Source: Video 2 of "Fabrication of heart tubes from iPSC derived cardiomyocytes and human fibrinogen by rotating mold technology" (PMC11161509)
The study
The authors build tube-shaped cardiac tissues by mixing cardiomyocytes made from human induced pluripotent stem cells with human foreskin fibroblasts in human fibrin. They form the tubes in a rotating mold or by pouring into a still, 3D printed mold (static casting), and examine cell distribution and function.

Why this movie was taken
It belongs to the comparison of the two fabrication methods at the same starting concentration, 25 million cells/mL. This is a static-cast tube after 8 days in serum-free medium, viewed live on its outer surface with a stereo microscope. The cardiomyocytes come from the "Ruby" reporter line (MHHi001-A-5), which carries the calcium sensor GCaMP6f (green, brighter when calcium rises). The line also has a red nuclear marker, not shown here. Single panel; no electrical pacing is mentioned for this recording. The methods give 60 frames per second for such recordings; the printed clock runs from 00:00 to about 8 s. Scale bar 200 µm.

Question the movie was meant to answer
How are the calcium-signalling cells distributed in this tube, and how does their calcium activity relate in time from cell to cell?

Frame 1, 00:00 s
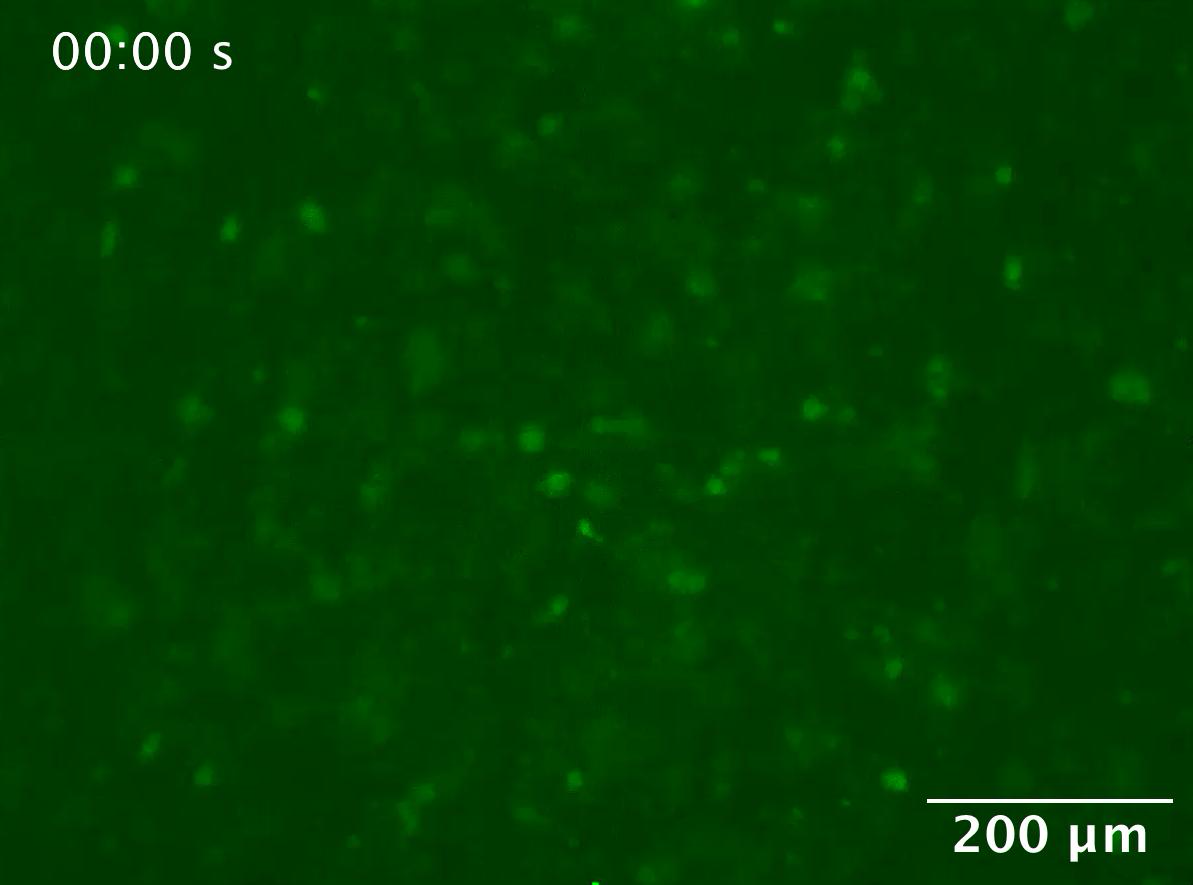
This tissue is a wall of human fibrin in which iPSC-derived cardiomyocytes and foreskin fibroblasts have been embedded for eight days. Only the cardiomyocytes carry GCaMP6f, so fibroblasts and matrix are unlabelled and fill the dark spaces. In a beating cardiomyocyte, an action potential opens L-type calcium channels, the entering calcium releases more from the sarcoplasmic reticulum, and the rise both drives contraction and brightens the sensor; SERCA and the sodium-calcium exchanger then clear it. iPSC-derived cardiomyocytes commonly fire spontaneously, and gap junctions let one cell's excitation trigger its neighbours. The recording therefore tests whether cells cast at 25 million/mL have joined into one electrical network or keep separate rhythms.

At this moment the visible cardiomyocytes lie mostly as single cells or small groups, often tens of micrometres apart. Most are compact, roughly 15–25 µm across, and a few are elongated, suggesting limited spreading; blurred, fainter ones probably sit deeper in the wall. No continuous sheet of signal joins them, although thin contacts or dim cells could be missed. Brightness differs between cells, but one frame cannot separate calcium level from sensor expression or depth, so whether any cell is mid-transient remains open.

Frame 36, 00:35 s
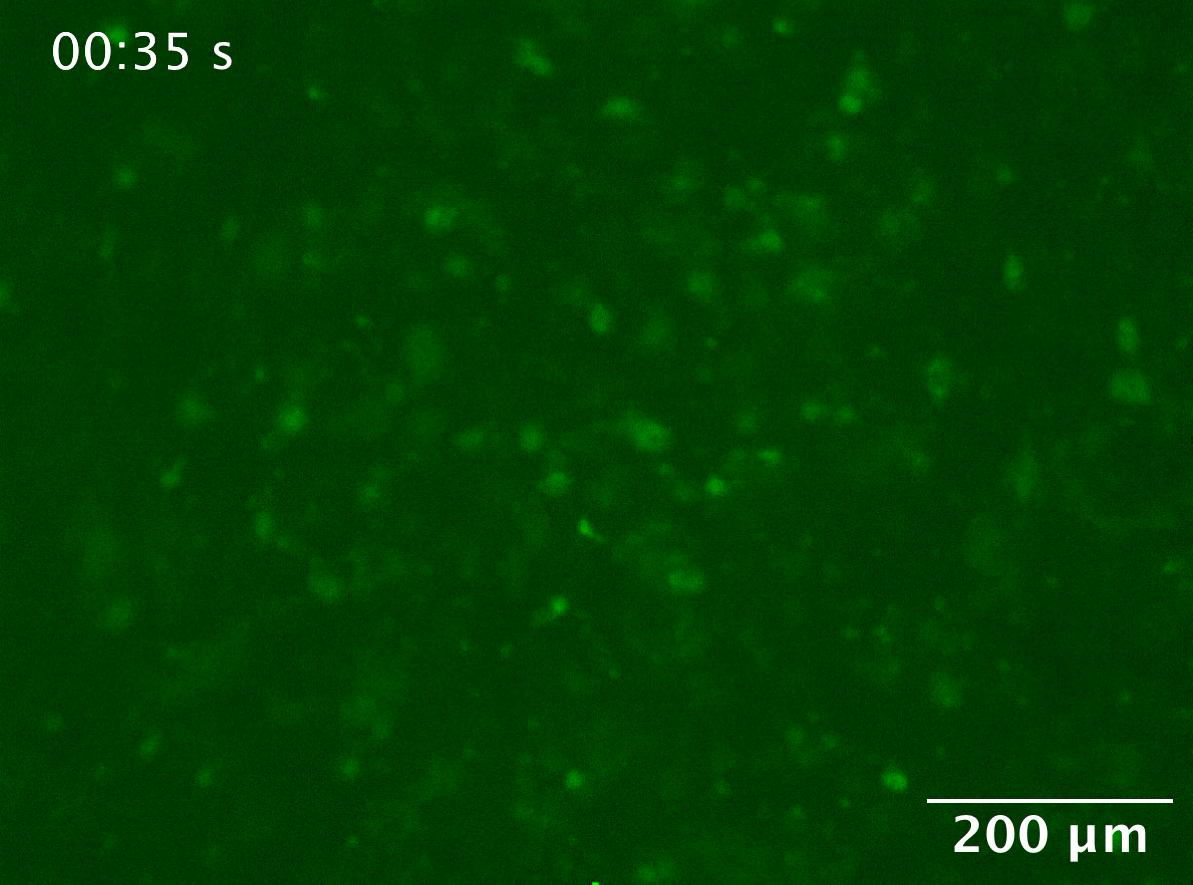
The cardiomyocytes are cycling calcium out of step: over roughly 0.6 s (the clock appears to count seconds and 60ths), some enter a transient while others leave one. About ten scattered cells that were dim or invisible brighten, several within the first 0.2–0.3 s, and most stay bright. This fits release from the sarcoplasmic reticulum followed by slower clearance. A compact cell at the end of the elongated central one peaks later, around 0.4–0.5 s. Meanwhile, several cells on the left and upper right fade, probably as SERCA and the exchanger clear calcium. This answers the first note's open question: some cells were already mid-transient.

Such opposite phases argue against one wave coupling all the cells. The near-simultaneous risers are weak evidence for a coupled subset, because the compressed video barely updates before 00:17 and then bunches separate starts into one step. At the right, one cell lights up while its close neighbour stays steady, so proximity does not ensure coupling. Other steady cells may be quiescent, damaged or autofluorescent. No clear tissue shortening accompanies these transients.

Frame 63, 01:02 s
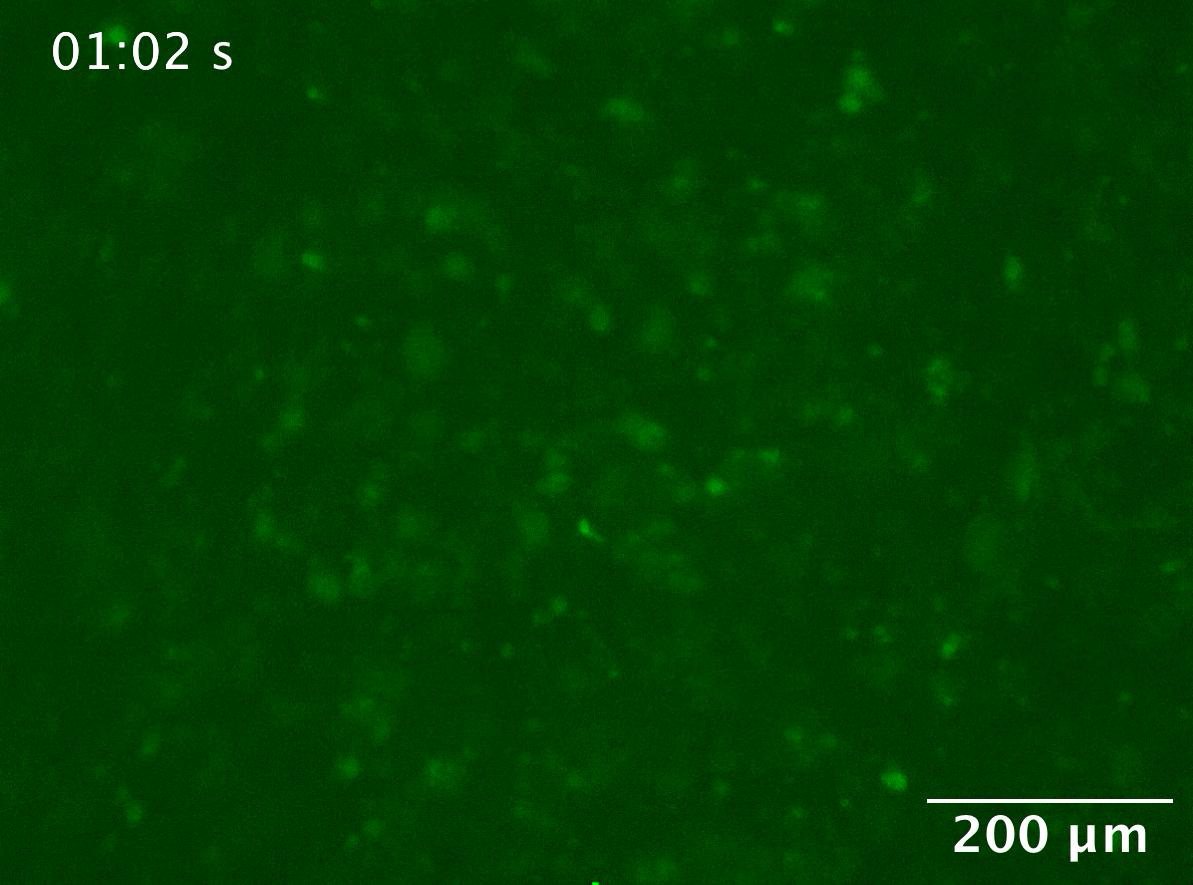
The cardiomyocytes are now mostly in the clearing phase: over about 0.45 s, more than ten scattered cells dim, among them several central ones, the cell near the lower edge and two neighbours at the right. Most are still sinking when the interval ends, so clearance takes longer than 0.4 s here. SERCA and the sodium-calcium exchanger lower cytosolic calcium, and the sensor may stretch the decay: GCaMP6f's own half-decay was 63 ms at 37 °C but 288 ms at 20 °C in vitro [PMC5138832].

A smaller set starts new transients against this trend. A broad, blurred cell just left of the steady elongated central one brightens by about 00:37, while a cell some 70 µm away is fading. Cells at the upper left and lower right also rise within this interval, and another at lower left rises later. No front passes between them, so local pacemaking or very small coupled groups remains the best reading.

The right-hand pair dims together, but one member lit up in the previous interval while the other was already bright, so their shared fall is probably coincidence. The elongated central cell and a few compact ones stay steadily bright, so brightness alone does not show activity.

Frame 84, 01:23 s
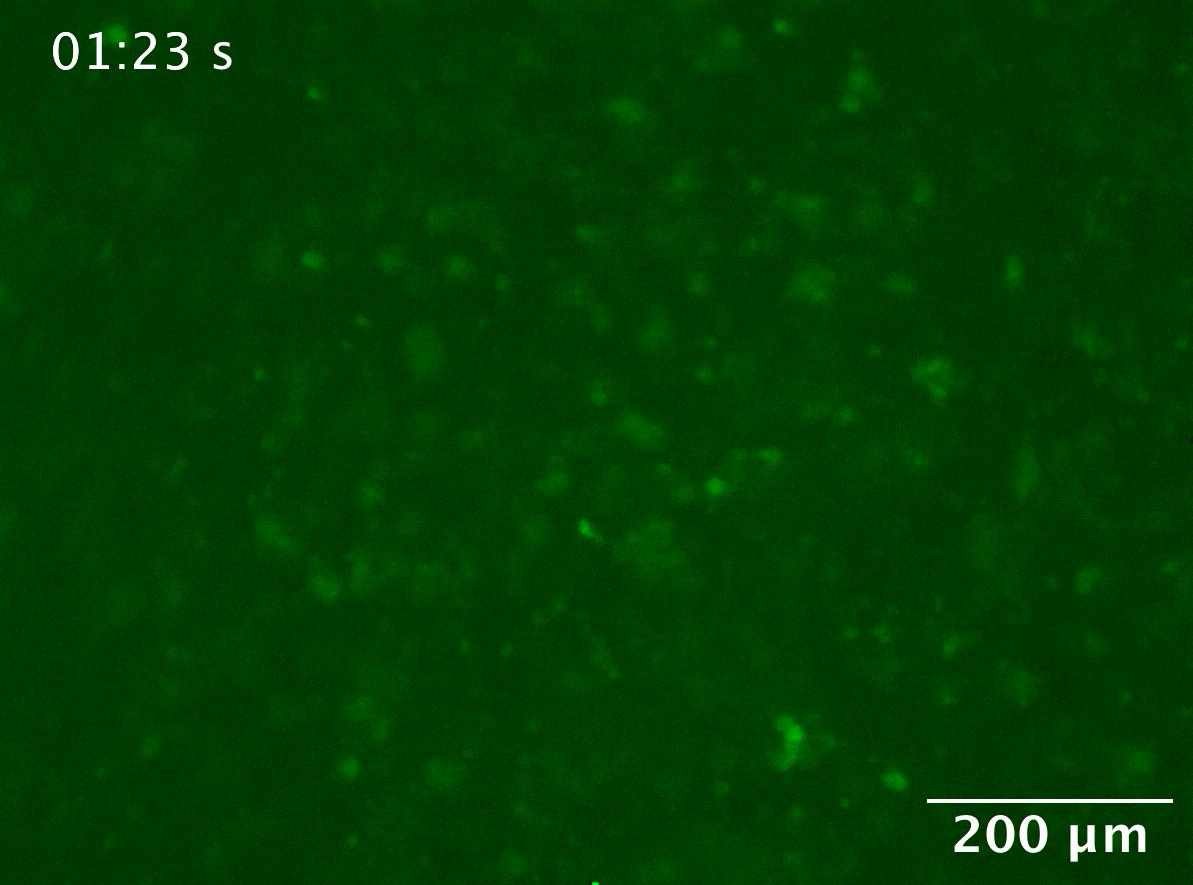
The cardiomyocytes keep turning over their active set: within about 0.35 s, new cells fire while others clear calcium. The strongest event is in a compact cluster about 45 µm across at lower right. It is faint until about 01:06, then rises close to its peak within about 0.2–0.3 s, as expected for release from the sarcoplasmic reticulum; the compressed video, which refreshes about every 0.16 s, hides the true speed of the upstroke. Its adjoining lobes brighten together, so they are probably gap-junction-coupled cells, though one irregular cell is possible.

The excitation does not visibly spread. The compact cell about 90 µm away, bright since the start, is already slowly clearing calcium as the cluster fires, and another lower-right cell, further up, also fades. Separate cells toward the right rise over the next 0.1–0.2 s, without an ordered front linking them to the cluster.

Near the right edge, several adjacent bodies are dim by about 01:12. Two of them fade together but did not start together, so this is poor evidence for local coupling. The tissue thus looks like small islands and single cells with their own timing; repeated cycles are needed to confirm this.

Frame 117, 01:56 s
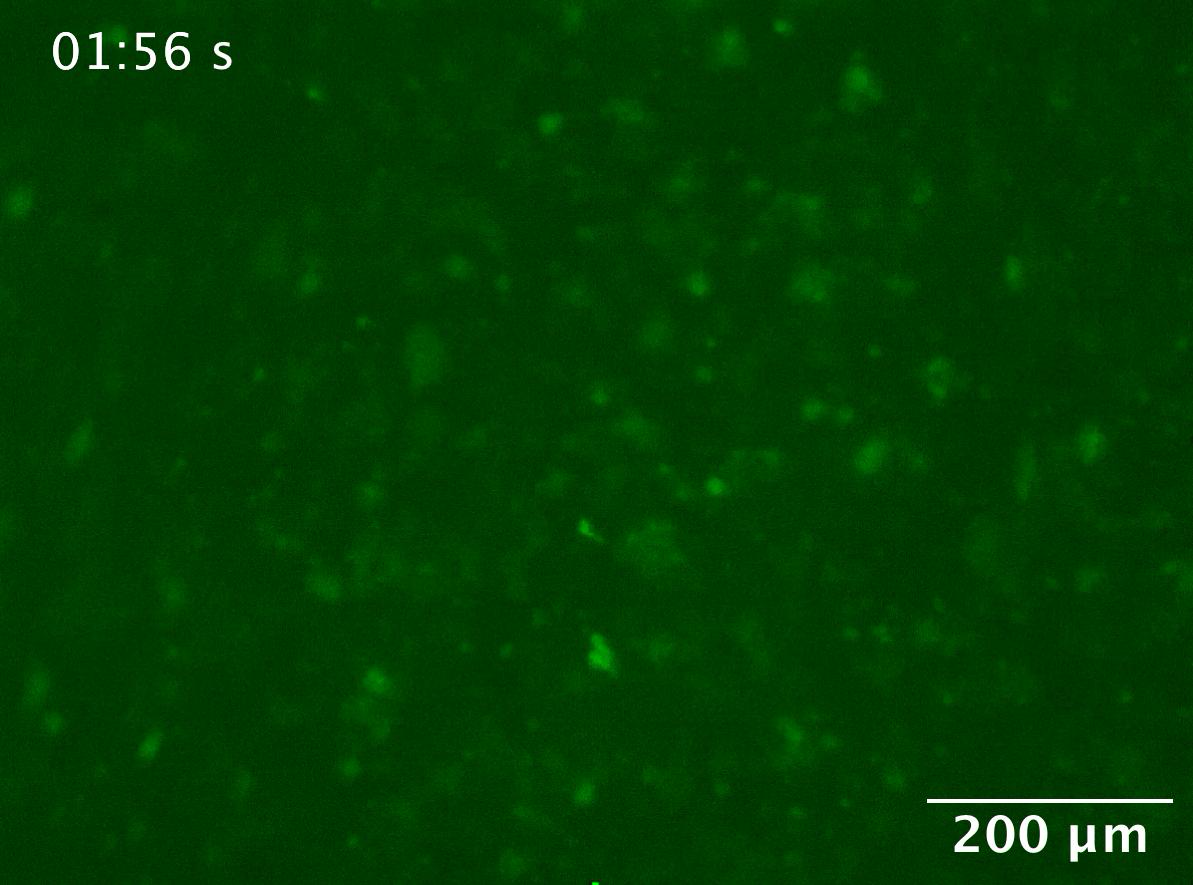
The cardiomyocytes again replace one active set with another, and one nearly complete transient can now be timed. The lower-right cluster, which fired just after 01:06, holds until about 01:34, then sinks close to its resting level by 01:56, about 0.8 s in all and 0.6 s at half-height. Its lobes fade together, which supports a coupled island (or one irregular cell). The compact neighbour some 90 µm away keeps fading on a much slower course, so it is in a long transient that is not tied to the cluster.

While the cluster was still bright, a lower-central cell began to rise around 01:17 and climbed steadily to a peak near 01:56, about 0.65 s. Such a slow climb is unlike a sharp single release and suggests prolonged calcium entry or release that builds up. The cell shows no measurable shortening: the part that brightens keeps a length of about 30 µm, and the faint tail beside it stays in place. A broader body to its upper right rises weakly and more gradually, and separate cells near the left edge and upper centre join around 01:50–01:56. These onsets are scattered, with no travelling front, so independent pacemaking remains the best explanation.

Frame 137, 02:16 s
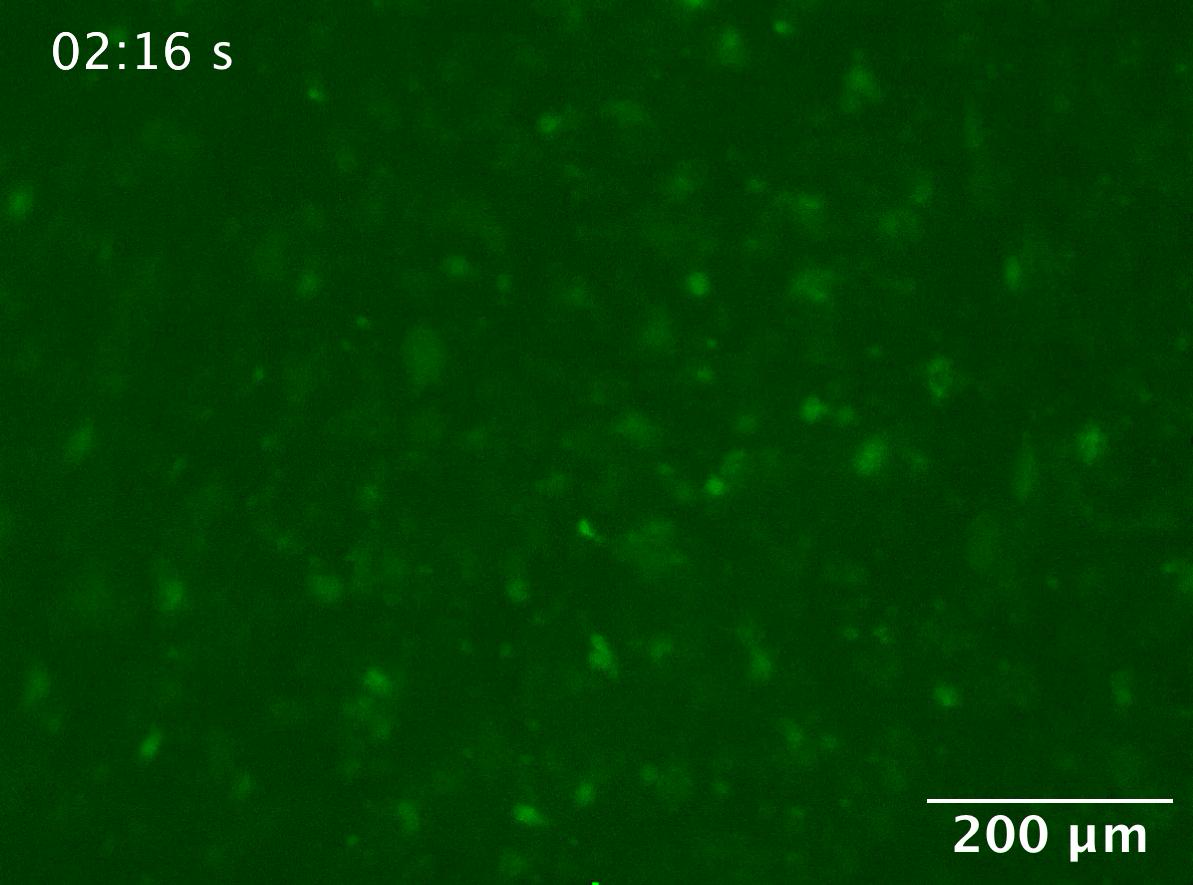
The cardiomyocytes change over their active set again within about 0.35 s, and the lower-central cell now begins the falling half of its cycle. It starts to clear by about 02:06 and has lost more than a third of its signal by 02:16. Its brightening part keeps the same length and its faint tail stays put, so the transient produces no detectable shortening or lengthening; the cell may be held by the fibrin, or its contraction may be too small to resolve.

About 130 µm to its right, a compact cell about 25 µm long ignites between about 02:03 and 02:06, at the end of a fainter body that hardly changes. The two together look stretched, but the brightening belongs mainly to the compact one. Small cells below and to the left of the lower-central cell also rise around then, while a compact cell farther right brightens later, toward 02:16. Cells near the upper centre and upper right fade meanwhile.

The near-simultaneous onsets could reflect hidden coupling, but steady cells lie between them and no front links them, so coincident independent firing remains more likely.

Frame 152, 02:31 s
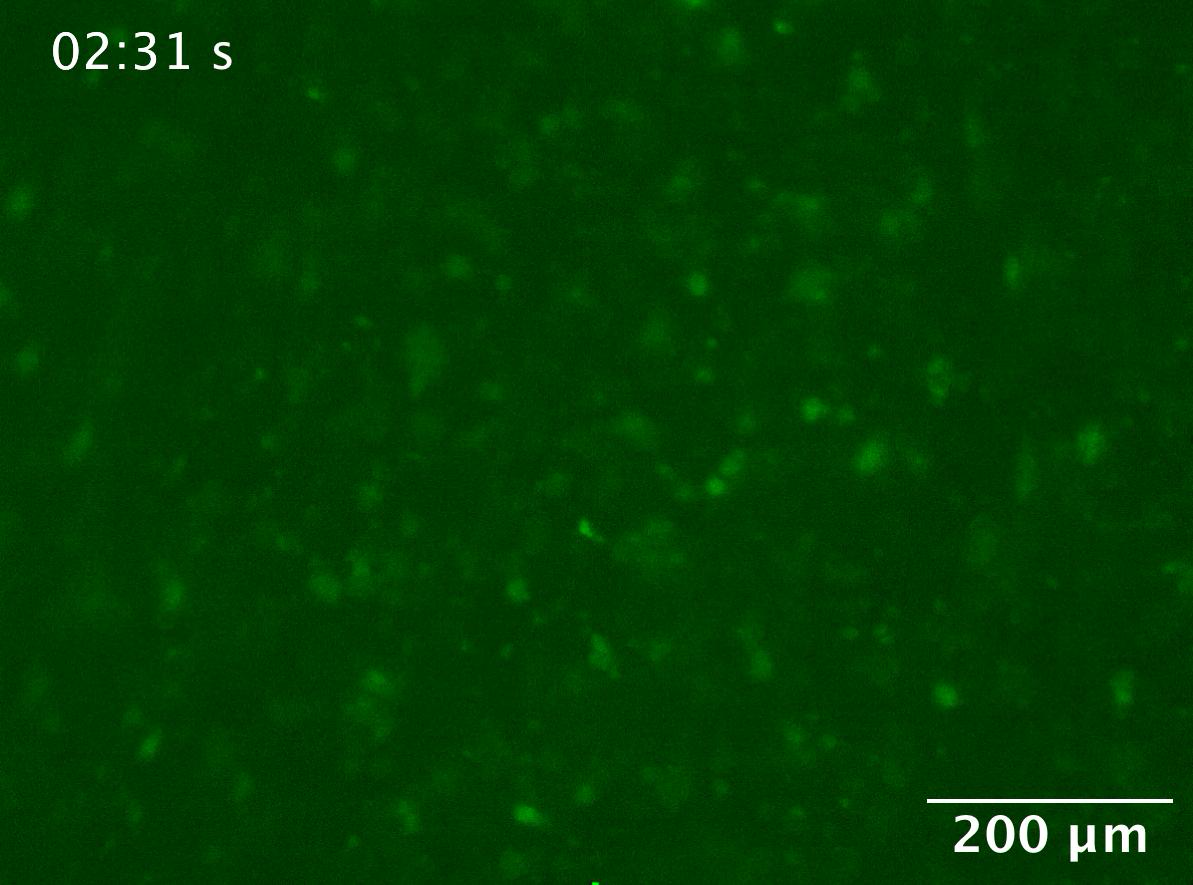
The cardiomyocytes hand activity to another set within about 0.25 s. Between about 02:24 and 02:26, at least four separate cells enter a transient: one left of centre, one above it toward the middle, one at the upper left and one near the left edge. They are roughly 200–300 µm apart with no visible path between them. The shared moment is probably a step of the compressed video, and the number of starts is no higher than in earlier intervals, so chance explains it without hidden coupling. Cells at the lower right also brighten around then.

The left-of-centre riser lies only about 30 µm from a cell that hardly changes, again showing that closeness does not guarantee coupling.

Meanwhile, the lower-central cell continues dimming, and small cells beside and below it fade by 02:31, consistent with calcium clearance. The compact cell that fired near 02:03 declines only slightly, so these neighbours differ in recovery timing as well as onset.

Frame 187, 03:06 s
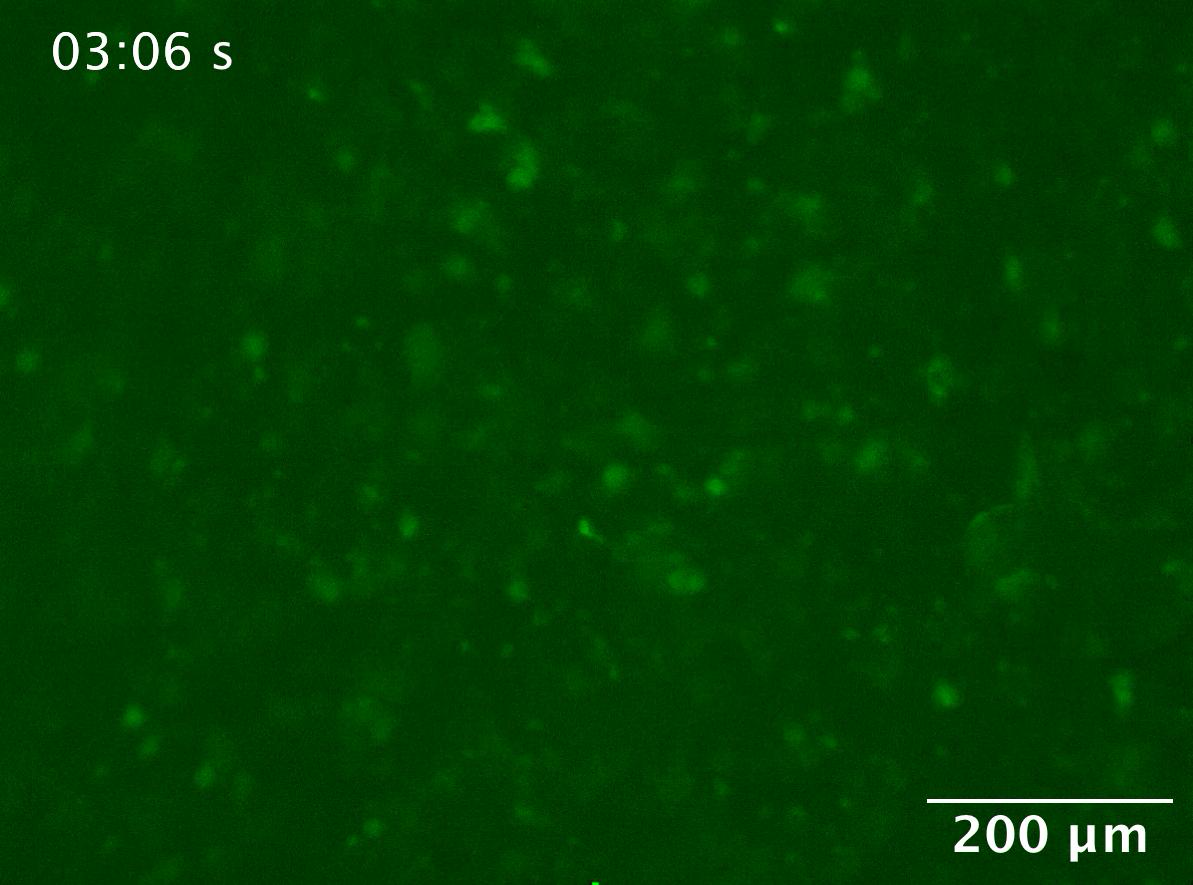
The cardiomyocytes hand over activity again within about 0.6 s, and the most organised firing so far comes from a neighbourhood left of the upper centre. One broad cell there rises by about 02:37, a cell some 50 µm away is lit by about 02:37–02:48, and a cell about 60 µm from the first follows by about 02:48–02:55. This staggered local recruitment could be slow or partial gap-junction coupling, although independent pacemakers could coincide and compressed video bunches the onsets.

A small cell just left of centre rises by 02:37 and has dimmed to less than half by 03:06, so it clears at about the same pace as the lower-right cluster did. The compact cell that fired near 02:03 has now faded too. Of a close pair right of centre, only one member drops, by about 02:48, so neighbouring cells can differ.

Around 02:50–03:00, two compact central bodies ignite about 100 µm apart. At the right, a thin curved rim and a body at its lower end light up together by 02:48 around a broad cell whose own brightness does not change. The rim is therefore probably a thin neighbouring cell, or a coupled pair, in its own transient. No wave crosses the field.

